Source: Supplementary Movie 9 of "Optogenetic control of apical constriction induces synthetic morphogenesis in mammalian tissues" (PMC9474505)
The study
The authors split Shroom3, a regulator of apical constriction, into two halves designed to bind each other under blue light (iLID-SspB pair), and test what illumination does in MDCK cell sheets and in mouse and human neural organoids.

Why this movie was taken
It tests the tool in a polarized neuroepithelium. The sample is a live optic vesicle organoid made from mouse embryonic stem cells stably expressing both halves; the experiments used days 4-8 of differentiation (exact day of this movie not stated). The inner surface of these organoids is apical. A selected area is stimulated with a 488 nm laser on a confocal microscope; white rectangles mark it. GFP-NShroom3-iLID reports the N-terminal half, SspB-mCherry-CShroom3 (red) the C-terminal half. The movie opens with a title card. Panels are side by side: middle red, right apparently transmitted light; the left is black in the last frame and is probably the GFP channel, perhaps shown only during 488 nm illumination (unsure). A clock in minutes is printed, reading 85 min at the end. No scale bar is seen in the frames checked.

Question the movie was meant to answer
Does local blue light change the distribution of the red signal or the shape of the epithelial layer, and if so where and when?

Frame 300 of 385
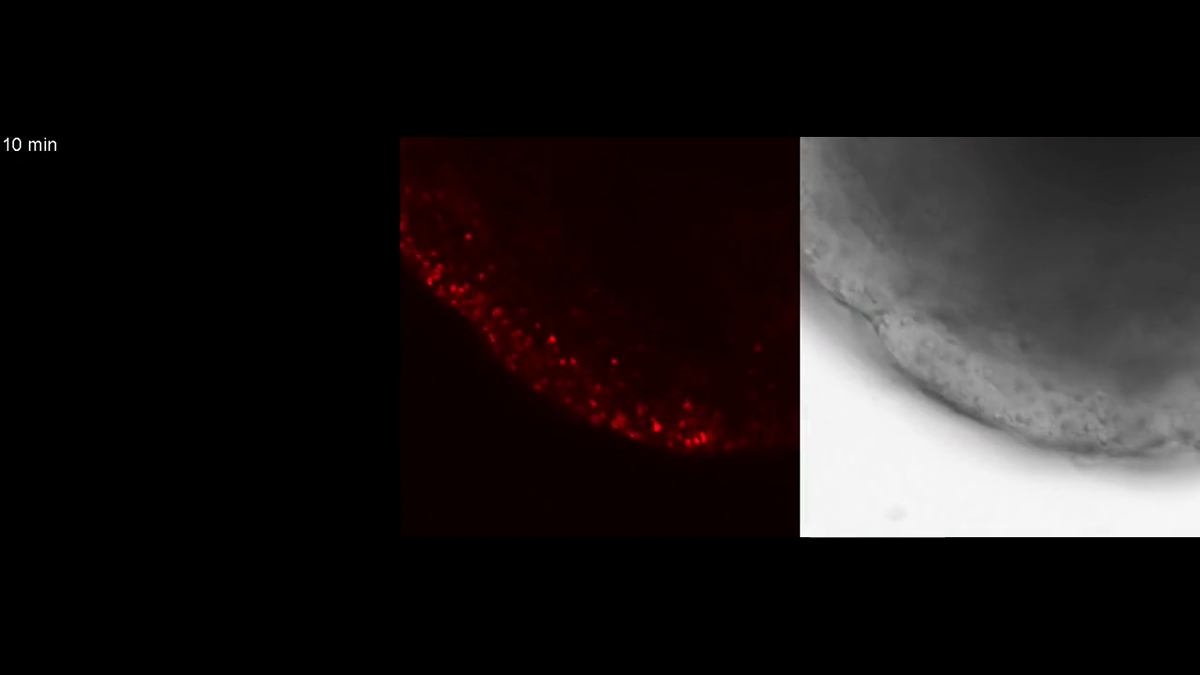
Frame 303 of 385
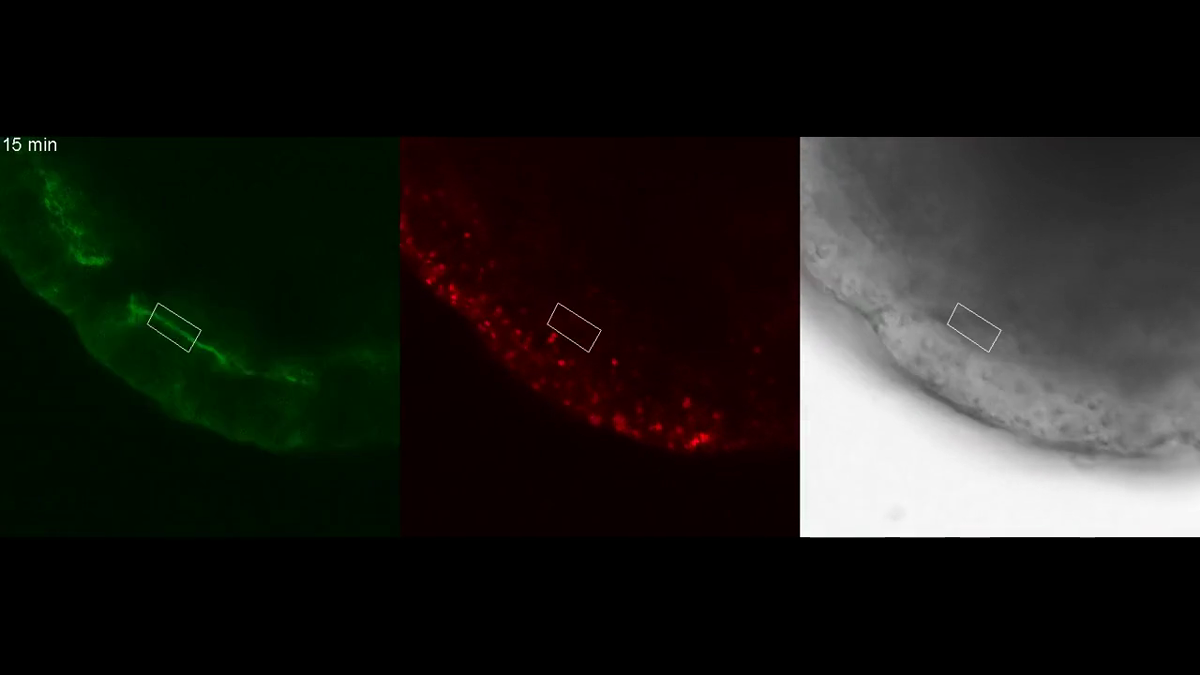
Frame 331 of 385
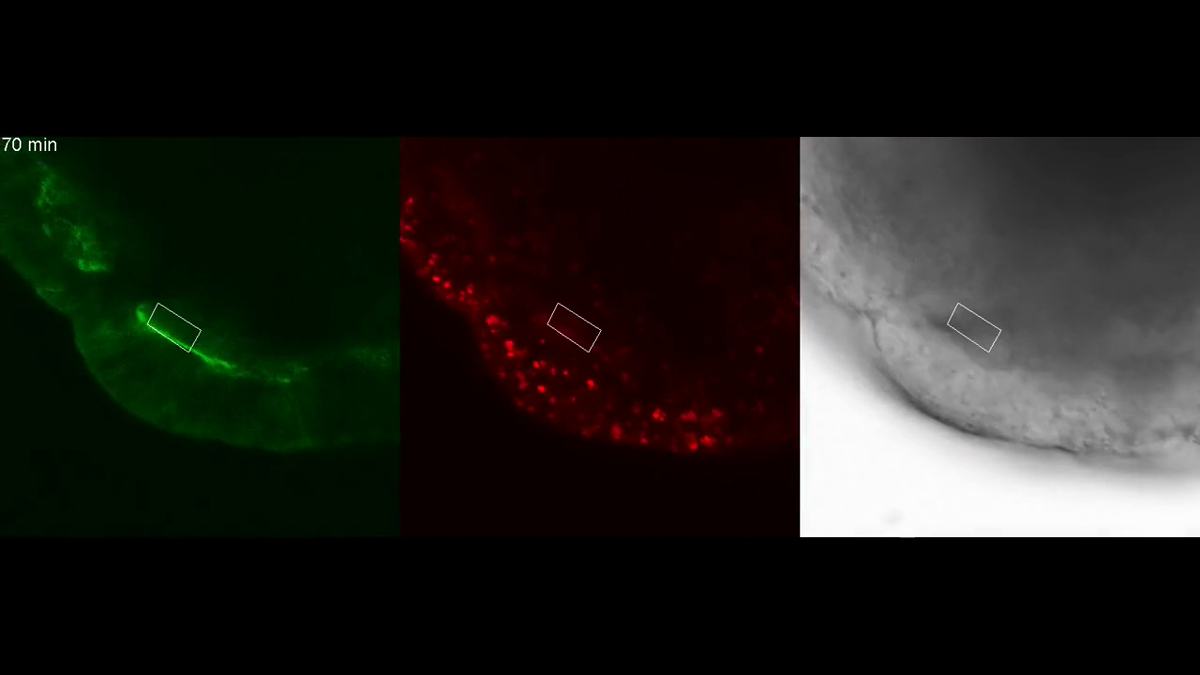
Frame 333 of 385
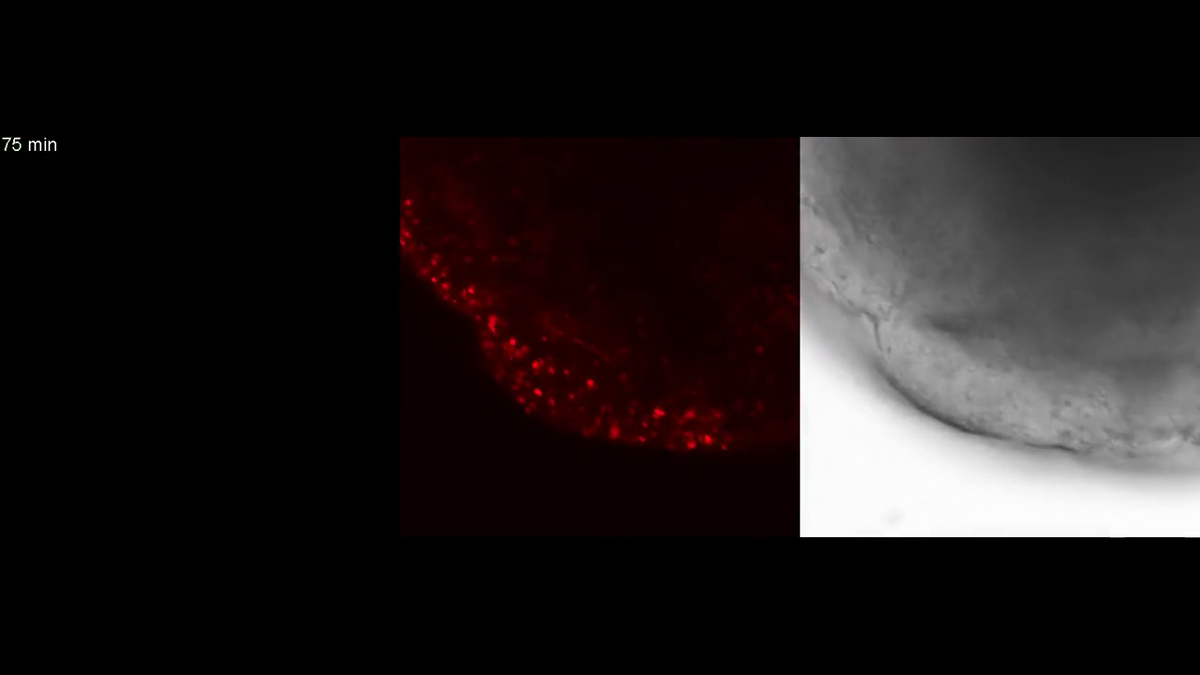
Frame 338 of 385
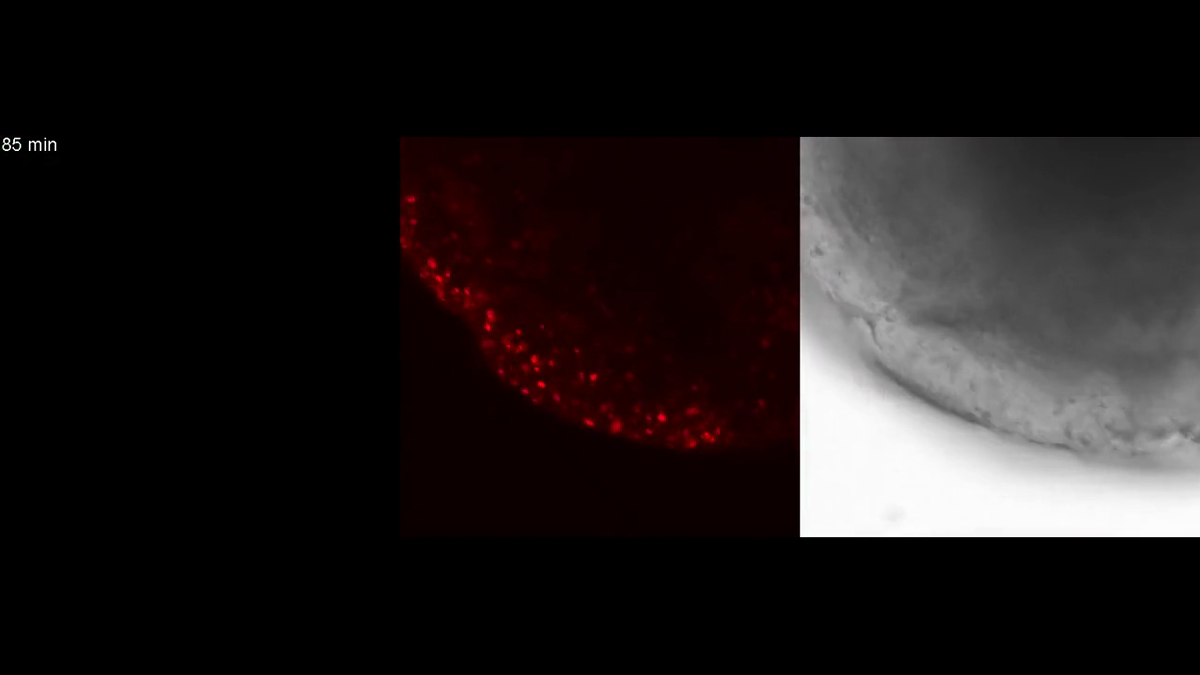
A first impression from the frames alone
Two phases: the sheet displaces first, then thickens. Seen: in the first five minutes after 15 min the layer shifts outward with only about 2% thickening. Thickness then rises to about 11% by 30 min and 14% by 40 min. Inference: fast apical narrowing may set curvature first, with cell lengthening limited by slower flow of cytoplasm, nuclei or lateral membrane. The authors' title stresses thickening, but the earliest response here is displacement of the sheet. Cell outlines are not resolved, and all passes replay one trial.

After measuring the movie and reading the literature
Light-stimulated neural layer bulges before it thickens
In 1 of 3 optic-vesicle recordings measured, five minutes of blue light pushed a stretch of the wall outward almost as one piece and most of its thickening came 5-25 minutes later; the other two did not show the outward shift of the whole wall.

An epithelium whose apical faces shrink can bend or become taller. The paper reports the second outcome for optic-vesicle organoids; the reader noticed that in Movie 9 the wall moved before it thickened. This holds in GFP for one trial, which is 1 of 3 optic-vesicle recordings measured, and the file replays that trial three times.

Two results speak against a general claim. First, the outward shift of the whole layer appears in 0 of 2 other movies. In Movie 11, also lit locally, the basal edge moves out at once but the apical half-maximum edge moves inward, and 23-53 % of the thickening is present in the first lit step. In Movie 10, lit throughout a vesicle, the outer edge stays still while the lumen shrinks slowly. Second, within Movie 9 the unsectioned transmitted-light image shows little early movement of the inner boundary and so gives immediate thickening.

In GFP, the apical surface under the rectangle moved 5.8 px (roughly 3 um) outward in five minutes and the basal surface 7.5 px, so thickness rose 2.4 %, then 6.6, 9.7 and 14.2 % at 10, 15 and 25 min of light. All 29 columns under the rectangle have thickness trailing apical and basal shift; beside it, 16 of 18 and 10 of 13 usable columns do. Neighbouring structures moved much less, and the movement reversed after light ended.

Outline curvature had made 41 % of its rise by five minutes, while the tracked apical band had shortened about 6 % of an eventual 11 %. Bending first is the likeliest reading, at about even odds. The tool itself is recruited within a minute in these organoids (Supplementary Fig. 2c), so recruitment is not the slow step. Cell wedging is inferred. Nothing here tests viscous flow, nuclei or membrane. A single plane with a 10x objective and a 15 % rise in section area leave a 3D bulge as a serious rival, and the lag is one or two frames.

The paper gives endpoint thickness (14.3 +/- 7.4 %, N = 19); Fig. 5b shows the bulge unmarked, and no organoid thickness time course was found in the text passages, Fig. 5 or Supplementary Figs. 2, 5 and 12. The nearest independent paper opened, on the Drosophila furrow, describes two phases in the opposite order. What is left as new is the order in one trial. Re-measuring the authors' 19 samples frame by frame, with unlit and C450V organoids, would show cheaply whether it is more than that.

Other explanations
1. 3D geometry or focal-plane effect (about 25 %): a bulge centred off the section moves the wall in plane and changes apparent thickness. For: single plane, 10x objective, section area between fixed lines grows 15 %, transmitted light disagrees. Against: near-still left vesicle and smooth curves exclude a simple stage jump, not a 3D bulge. No z data, so untested.
2. One process sampled coarsely, no real ordering (about 20 %): one-to-two-frame lag; Movie 11 thickens 23-53 % in its first lit step. Against: 29 of 29 columns under the rectangle in Movie 9 have thickness behind both apical and basal shift.
3. Passive drift or spontaneous movement (under 5 %): before light the rim crept inward (79.0 to 77.5 px), reversed at light on and again at light off. No unlit organoid movie to test it.
4. Rectangle-line or brightening artefact (under 5 % for the first step): apical peak is 6-12 px from the line at 15 and 20 min and three basal-edge definitions agree. May affect values after 50 min.

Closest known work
PMC9474505 (source, opened): same trial; thickening endpoint, fast apical response and height time course in MDCK. Left as new: the order of outward bulge and thickening within this organoid trial.
PMC8896829 (opened, passages): nearest independent paper. Drosophila ventral furrow has two phases in the opposite order (constriction with lengthening first, folding with shortening second); lengthening described as a direct viscous response to apical constriction. Differs in order, tissue and geometry.
PMC5106510 (opened, passages): Xenopus neural tube simulation; elongation precedes constriction; elongation alone can thicken without bending.
Abstracts only: PMC7717907, PMC11586522, PMC6276876 (optogenetic Rho1, viscous shear, basal relaxation).
Searches found no report of bulging before thickening after acute apical constriction in mammalian neuroepithelium; titles and abstracts of open papers only.

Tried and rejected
First apical detection locked on the rectangle outline (84 px at 15 min); fixed by a narrower window and inpainting. Phase correlation gave near-zero shifts everywhere and may lock to fixed patterns; replaced by block matching with a synthetic control. Block matching over 30-70 min and in low-score texture not used. Transmitted-light inner edge not used as apical marker but reported as a conflict. Apical quadratic curvature too noisy. Apical shift left of the rectangle noisy, bootstrap fractions there meaningless. First Movie 11 estimate (max-gradient edge, first step about 40 %) was sensitive to apical brightening; re-measured with half-maximum and peak, which widened it to 23-53 %.

